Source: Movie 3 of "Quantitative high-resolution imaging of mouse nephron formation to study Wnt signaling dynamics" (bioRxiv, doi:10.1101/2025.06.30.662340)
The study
The authors culture dissected mouse embryonic kidneys (E12.5 or E13.5; the exact stage here is not stated) on fibronectin-coated glass in a low volume of medium, and film them to follow Wnt signalling while nephrons form. Such kidneys contain a branching epithelial ureteric tree and surrounding mesenchyme from which nephrons arise; neither is labelled in the frames.

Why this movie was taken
It combines two endogenously tagged knock-in reporters in one kidney. Cherry-Lef1 (label light blue) reports Lef1, a transcription factor of the Wnt pathway. Ctnnb1-Venus (label yellow-orange; shown in a purple-to-orange-to-yellow scale, apparently dim to bright) reports β-catenin, which acts in Wnt signalling and in cell-cell junctions. No treatment is mentioned. Single merged panel, confocal time-lapse, apparently a projection of several planes. Images every 10 min; printed clock 00:00 to 12:10, read as hours:minutes. Scale bar 100 µm.

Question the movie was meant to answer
Where and when does each of the two tagged proteins appear in the growing kidney, and how do the two signals relate in space and time?

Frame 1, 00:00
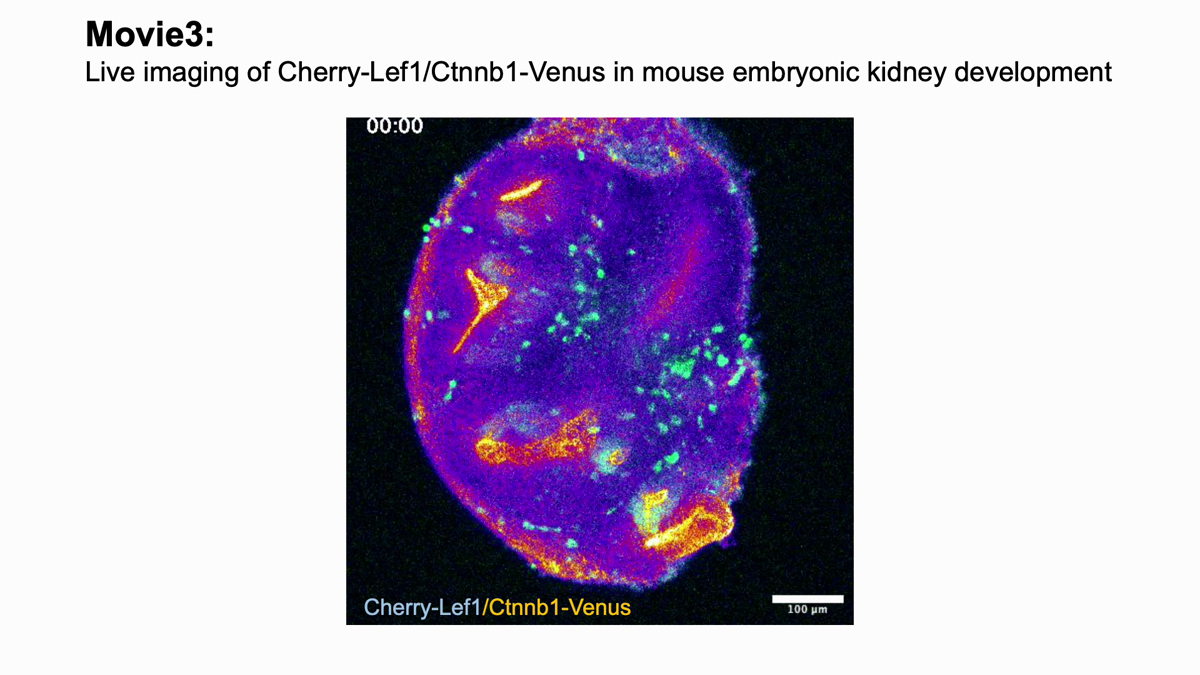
The kidney grows by an exchange between two tissues. The ureteric epithelium branches, and in other work its Wnt9b helps push nearby nephron progenitors to cluster, switch on Wnt4 and become epithelial, first as pretubular aggregates and then as renal vesicles (PMC3928513). In Wnt-responding cells, β-catenin enters the nucleus and activates genes with TCF/Lef factors; Lef1 is both a partner and a common target. Much β-catenin also binds cadherins at junctions, so strong Ctnnb1-Venus alone does not mean signalling. The movie asks where the two proteins meet as nephrons form.

Nephron formation has already begun. Ctnnb1-Venus is strongest in elongated and forked structures, probably ureteric branches rich in junctions, and is dimmer through the surrounding mesenchyme. Cherry-Lef1 is concentrated in patches beside these branches, as expected for induced nephron precursors. The patches seem to differ in maturity: a diffuse one beside the long branch and a fainter one beyond the thin lower end of the upper forked branch have little β-catenin enrichment, whereas two others enclose β-catenin-rich centres, probably cells building junctions around an apical centre. Lef1 may therefore precede epithelialisation, although one time point cannot show that order. The compact, very bright bodies scattered through the interior carry almost no Ctnnb1-Venus and are probably autofluorescent blood cells or macrophages rather than Lef1-expressing nephron cells.

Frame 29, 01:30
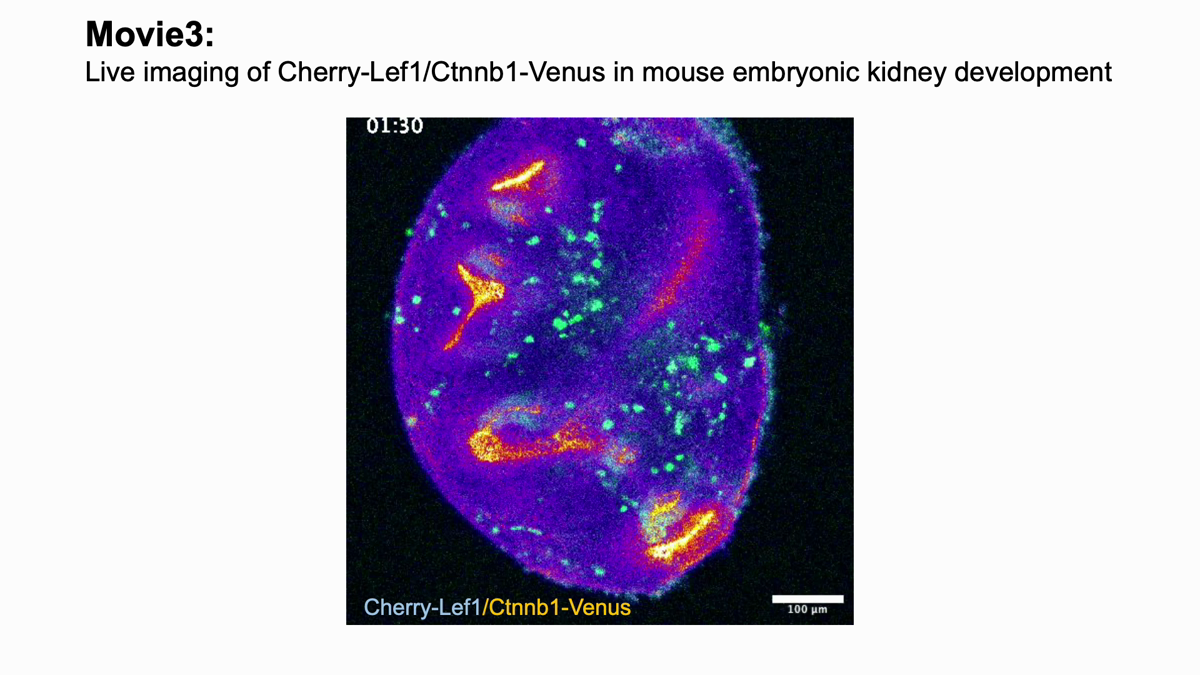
The Lef1-positive patch beside the long branch now appears to be starting epithelial organisation. It had little β-catenin enrichment at first, but a thin, curved Ctnnb1-Venus line becomes faintly visible through it after about 40 minutes and is clear by 01:30, while Cherry-Lef1 persists. Lef1 was therefore in view before β-catenin enrichment here, as the earlier note suggested, although the lead seen in this patch is short. The line's narrow form fits cadherin-bound β-catenin gathering where cells align their apical sides better than nuclear signalling, although tissue shifting through the imaged planes could also have exposed it. The smaller patches by the upper branches also show β-catenin streaks at their edges, but these change less.

The explant widens by about a tenth and its β-catenin-rich rim fades, probably because the kidney is flattening and spreading on fibronectin. The lowest branch keeps the bright line it had at the start but loses the loop at its outer end, as the bulge it formed at the kidney's edge is smoothed away. This looks like the edge being drawn flat rather than a lumen closing, and the rim's loss need not mean β-catenin was degraded.

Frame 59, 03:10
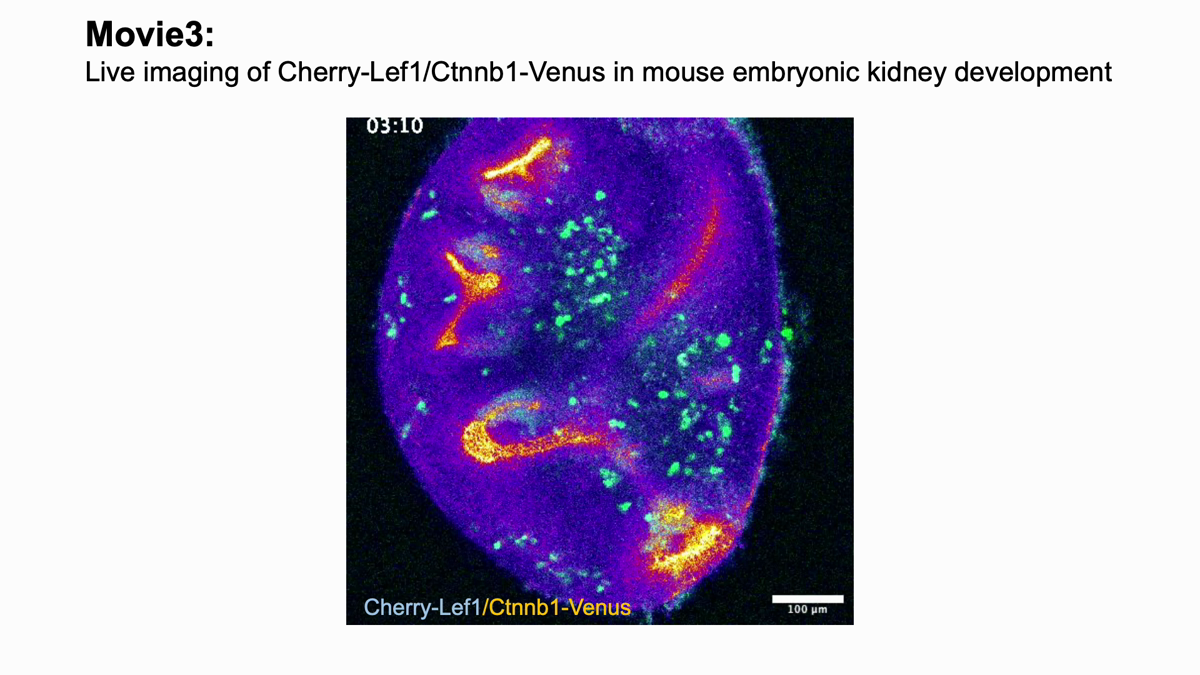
The nephron precursor beside the long branch is probably strengthening its epithelial junctions. Its thin Ctnnb1-Venus line brightens and thickens gradually into an arc that runs continuously into the branch tip. The arc lies within the Cherry-Lef1 patch, where Lef1 is several times stronger than along the branch's own stalk, so a second ureteric arm curling into view is unlikely. In other work, the distal end of the renal vesicle, where β-catenin activity is highest, joins the ureteric tip (PMC4337611), so this may be an early connection, although projection can make neighbours look joined.

The ureteric tree is also remodelling. The lower end of the upper forked branch widens from a thin point into a small wedge, perhaps a swelling tip, beside faint Lef1. The topmost branch gains a short spur. The lowest branch thickens from a line into a curved band, and the β-catenin centre of the Lef1-rich nephron beside it makes the pair look like a loop. Among the interior bodies, a short β-catenin streak appears inside a weak Lef1 patch, perhaps another nephron coming into view.

The explant keeps spreading. Most bright interior bodies travel with the surrounding tissue and a minority shift farther, which fits some motile macrophages but does not exclude blood cells in shifting vessels.

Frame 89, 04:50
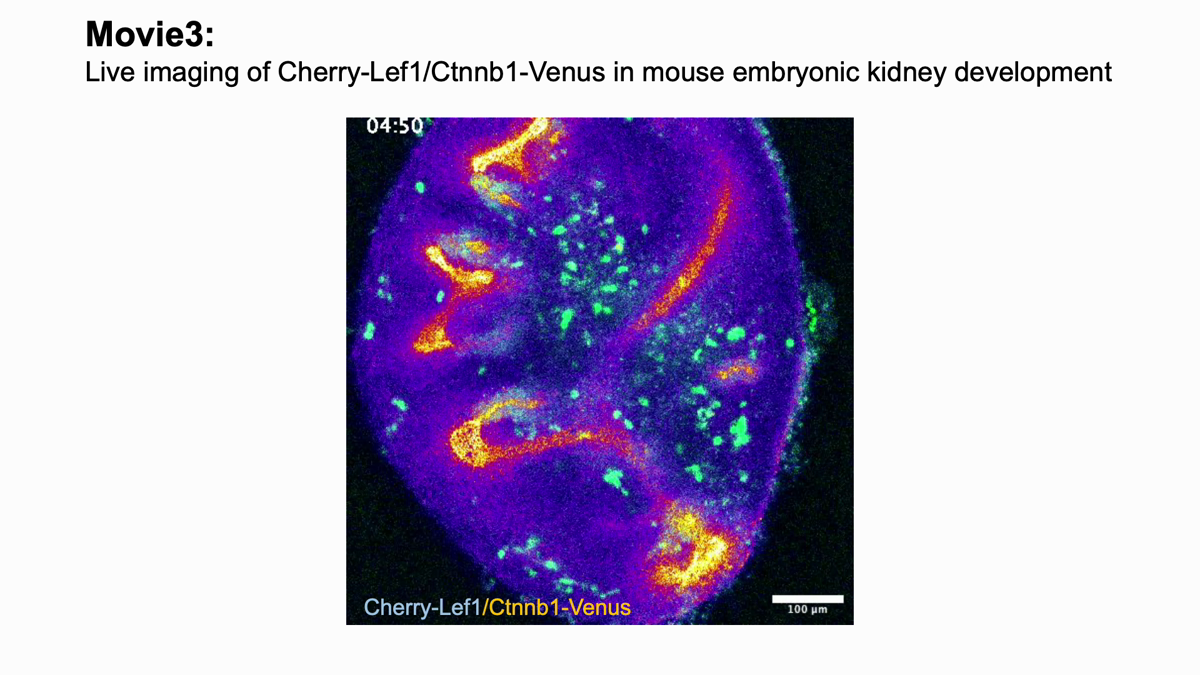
The nephron precursor beneath the swelling lower tip of the upper forked branch is building up and starting to epithelialise. Its Cherry-Lef1, a faint haze since the start, strengthens steadily into a distinct curved patch. Toward the end of the interval a faint Ctnnb1-Venus line extends into the patch from the ureteric tip. Lef1 has thus been visible here for about four hours before β-catenin begins to gather, a clearer lead than beside the long branch. The growth of the line from the end facing the tip fits other work in which β-catenin activity in early nephrons spreads from the distal end, where they join the ureteric tree (PMC4337611). The Lef1 patch under the topmost branch looks more advanced, since its β-catenin streak sharpens and now meets the branch tip.

The long branch's β-catenin arc brightens only moderately.

The ureteric tree becomes easier to trace. The long curved branch opposite brightens; it is smooth, unbranched and leaves the explant, so it is probably the ureter. A bridge also links the long branch's stalk to the lowest branch. The explant widens meanwhile, so flattening probably brings deeper epithelium into the imaged planes. The short interior streak brightens within its own Cherry-Lef1 patch, which favours an early nephron.

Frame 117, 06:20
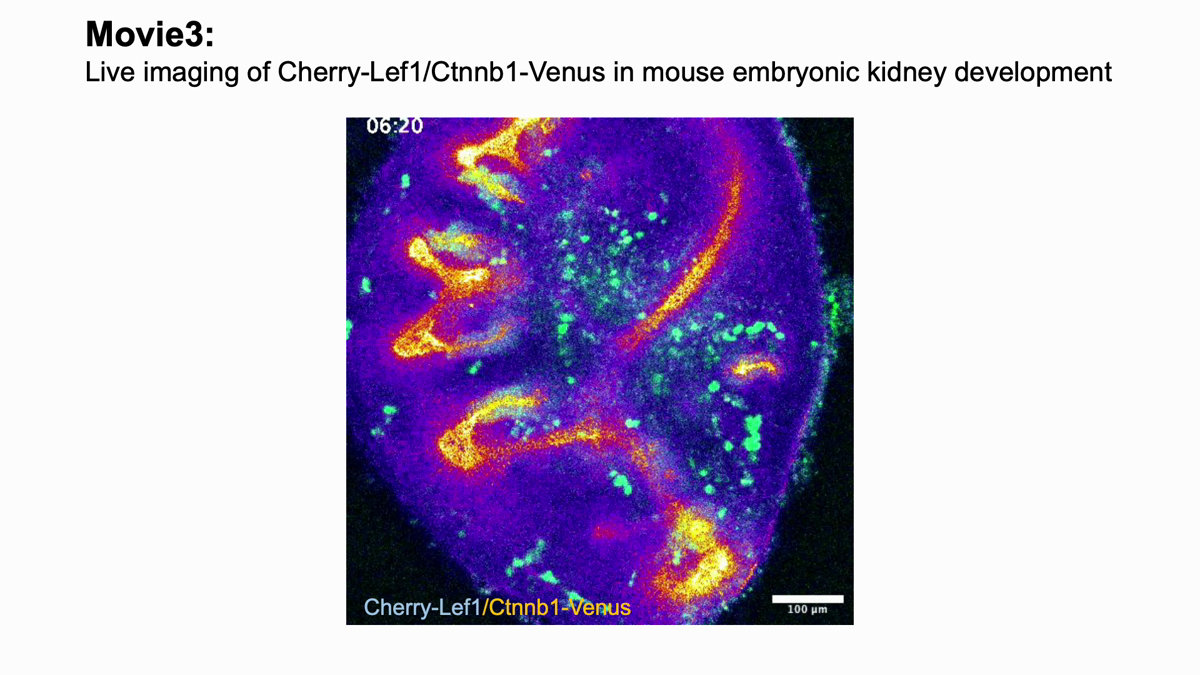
The precursor beneath the lower tip of the upper forked branch is now organising as an epithelium along its length. Its Ctnnb1-Venus line reaches through the Cherry-Lef1 patch by about 05:30, having lengthened away from the ureteric tip, and then brightens. This repeats, a few hours later, the Lef1-before-β-catenin order seen beside the long branch. There the arc thickens and brightens with Lef1 still hugging it, as expected of a nephron precursor, though tissue shifting through the imaged planes could contribute to the brightening.

The interior streak sharpens into a short, bright arc inside a compact Cherry-Lef1 patch. Lef1 along the arc is several times that of the adjacent tissue, so this is probably another early nephron rather than a ureteric segment. The more diffuse Lef1 beside the curved branch may be stroma, or precursors not yet clearly in view: in other work, Wnt7b from ureteric stalks turns on Lef1 in the stroma around them (PMC3928513).

The curved branch brightens and a faint β-catenin spot appears below the long branch while the explant keeps spreading, so flattening probably still exposes deeper epithelium.

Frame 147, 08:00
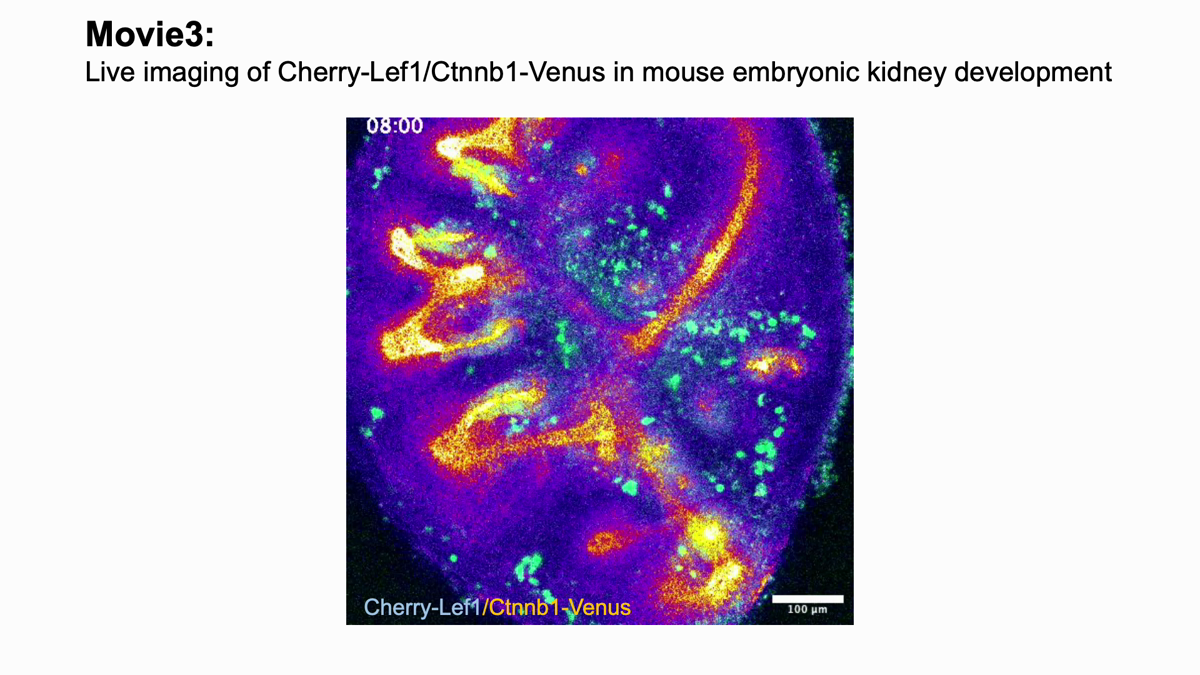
The ureteric tree now looks like one connected network. The curved branch's inner end strengthens and points toward the long branch's stalk, whose junction thickens from a line into a wedge with a faint β-catenin haze between them. The spot below the long branch grows gradually into a bright oval without clear Lef1, probably a ureteric tip. With several separate structures emerging together and the already visible curved branch brightening too, flattening toward the imaged planes remains likelier than new outgrowth.

The nephron precursor beneath the upper forked branch continues to epithelialise: its Ctnnb1-Venus streak thickens and brightens back to the ureteric tip, with Cherry-Lef1 still alongside. This persistence suggests that junction building does not require the cells to lose Lef1 first.

Small β-catenin spots within Lef1 haze, one near the topmost branch and a fainter one beside the interior arc, are probably further early nephrons. The one beside the arc appears first as a rounded Lef1 patch and gains its spot roughly half an hour later, although both could be rising into view. Lef1-rich bodies with β-catenin centres also become distinct along the trunk to the lowest branch. The interior arc, still within Lef1-positive cells, becomes uneven, with a bright inner part and a dimmer outer limb, so this nephron may be bending or tilting.

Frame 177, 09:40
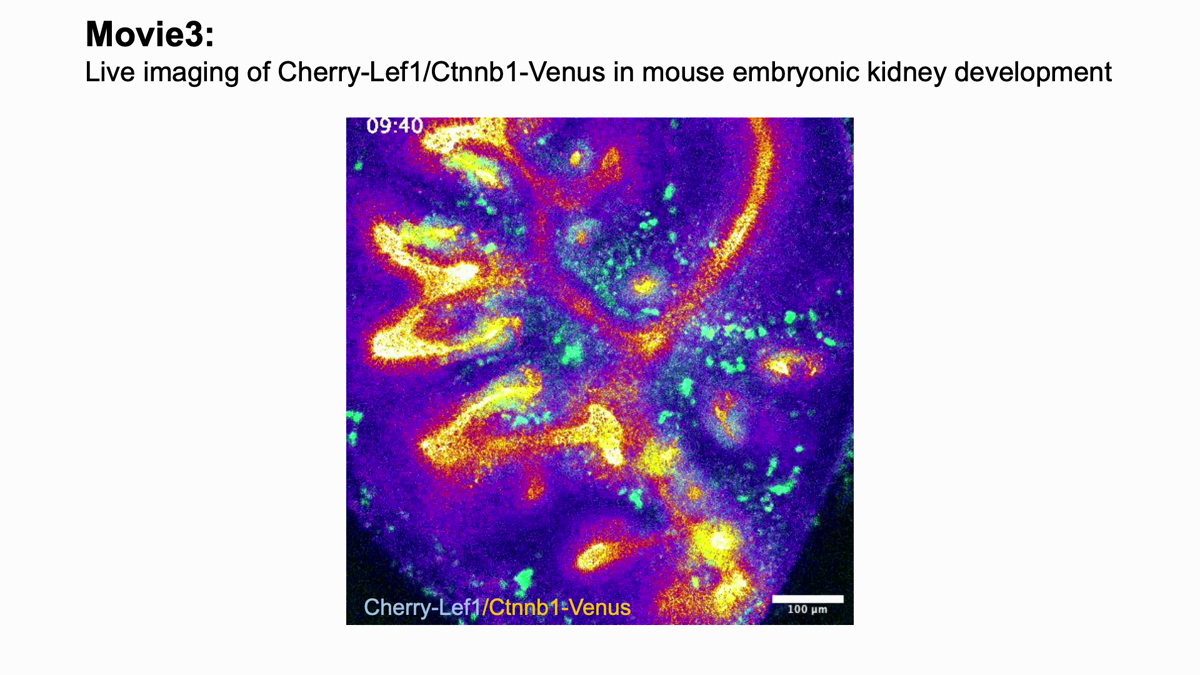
Several early nephrons are now recognisable inside the kidney. Two rounded bodies flanking the curved branch's inner end, another farther in and one near the topmost branch each have a β-catenin-rich centre within a Cherry-Lef1 halo, and similar bodies line the trunk to the lowest branch. This fits renal vesicles or their derivatives, with junctions gathered around an apical centre. In the body farther in, a strong Lef1 halo surrounds a core that is still weak, which is consistent with Lef1 coming first. Flattening may have brought both proteins into view at different depths, however, so these bodies are a weaker test of order than the precursors at the branch tips.

The ureteric tree reads as more continuous: a dim Ctnnb1-Venus band gradually links the curved branch's inner end to the topmost branch, making this link clearer than the one toward the long branch. The oval below the long branch brightens and its stalk toward the lowest branch becomes clearer, supporting a tip, while a fainter spot appears between oval and long branch. The older precursors keep both signals, so Lef1 still persists alongside established junctions.

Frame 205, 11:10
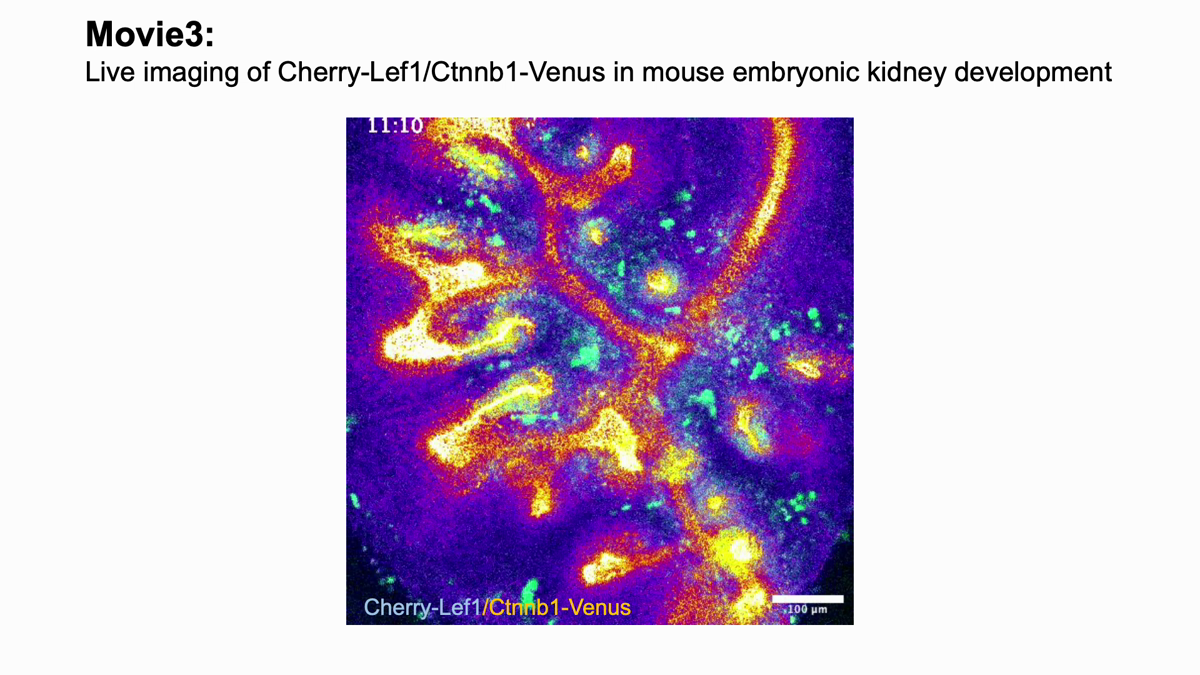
The ureteric tree now reads as one network that feeds several nephron-forming sites. The band between the curved branch's inner end and the topmost branch brightens steadily, and the haze toward the long branch's stalk fills in as a Ctnnb1-Venus bridge, so that weaker link now looks real too. The faint spot beneath the long branch becomes a bright nub on a short stalk from it, probably a side tip. The spur beside the inner nephron near the topmost branch also brightens. Meanwhile the upper arm of the upper forked branch dims and blurs as the explant keeps spreading, so tissue moving through the imaged planes explains this mix better than a general rise in β-catenin.

The early nephron across the ureteric trunk from the long branch gains a brighter, longer β-catenin core, while Cherry-Lef1 lies mainly along one end and flank. This may be early patterning: in other nephrons Lef1 follows a β-catenin activity gradient that is highest distally (PMC4337611), but tilt could also produce it. The nephron first seen as an interior arc now shows a short β-catenin ring around a dark slit, perhaps a lumen. The other inner nephrons keep β-catenin centres within Lef1 halos.

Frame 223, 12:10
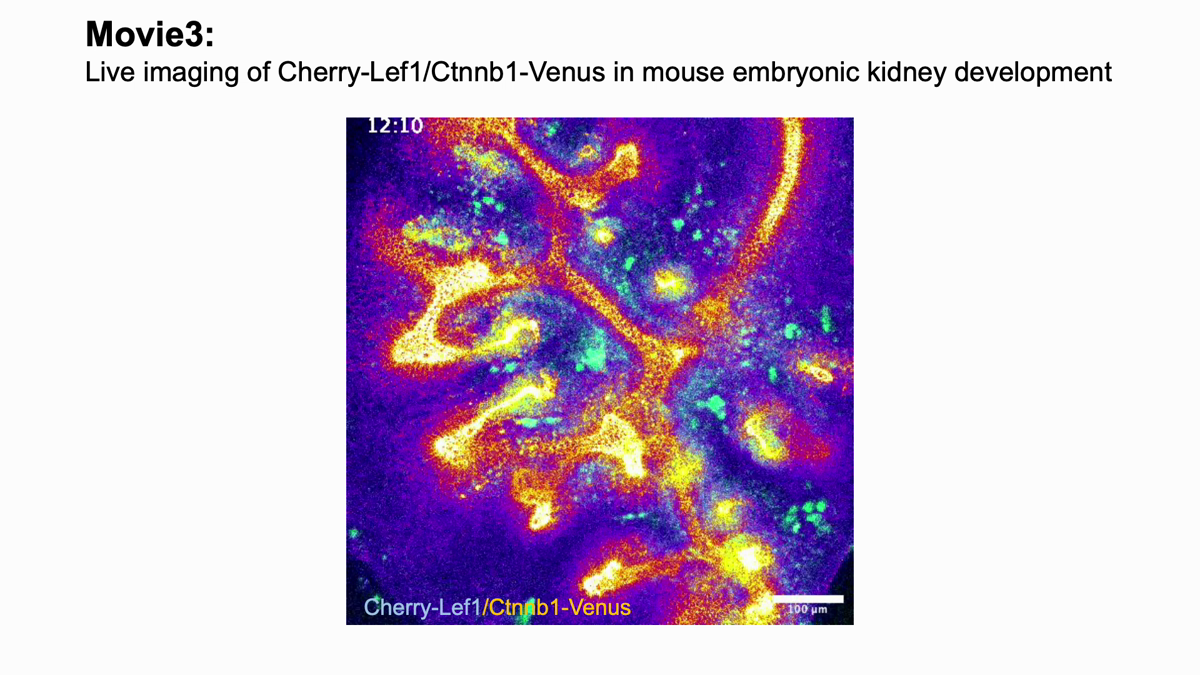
By the end of the movie, nephrons are still present at several sites while the ureteric tree shifts through the imaged planes. The elongated nephron gains a thicker, brighter β-catenin core with Cherry-Lef1 still alongside, so its epithelial organisation may be strengthening, although the ureteric epithelium has brightened as well. A fainter Ctnnb1-Venus area grows on its far side, perhaps a neighbouring ureteric tip.

The nephrons under the topmost branch and on the upper forked branch's upper arm lose their β-catenin lines while their Lef1 patches remain. With the neighbouring ureteric tips blurring too, these nephrons are probably leaving the best-imaged plane rather than dismantling junctions. The side nub under the long branch broadens gradually at its base, which fits outgrowth or tissue rising into view. The curved branch's inner end becomes a hazy round patch and the link to the topmost branch dims as the central trunk sharpens, so local flattening or tilt still explains these changes best.

Overall, Lef1 precedes β-catenin enrichment in two early precursors, by about 40 minutes in one and about four hours in the other, then both persist side by side. The visible β-catenin mostly marks epithelial structure; nuclear β-catenin signalling cannot be resolved here.

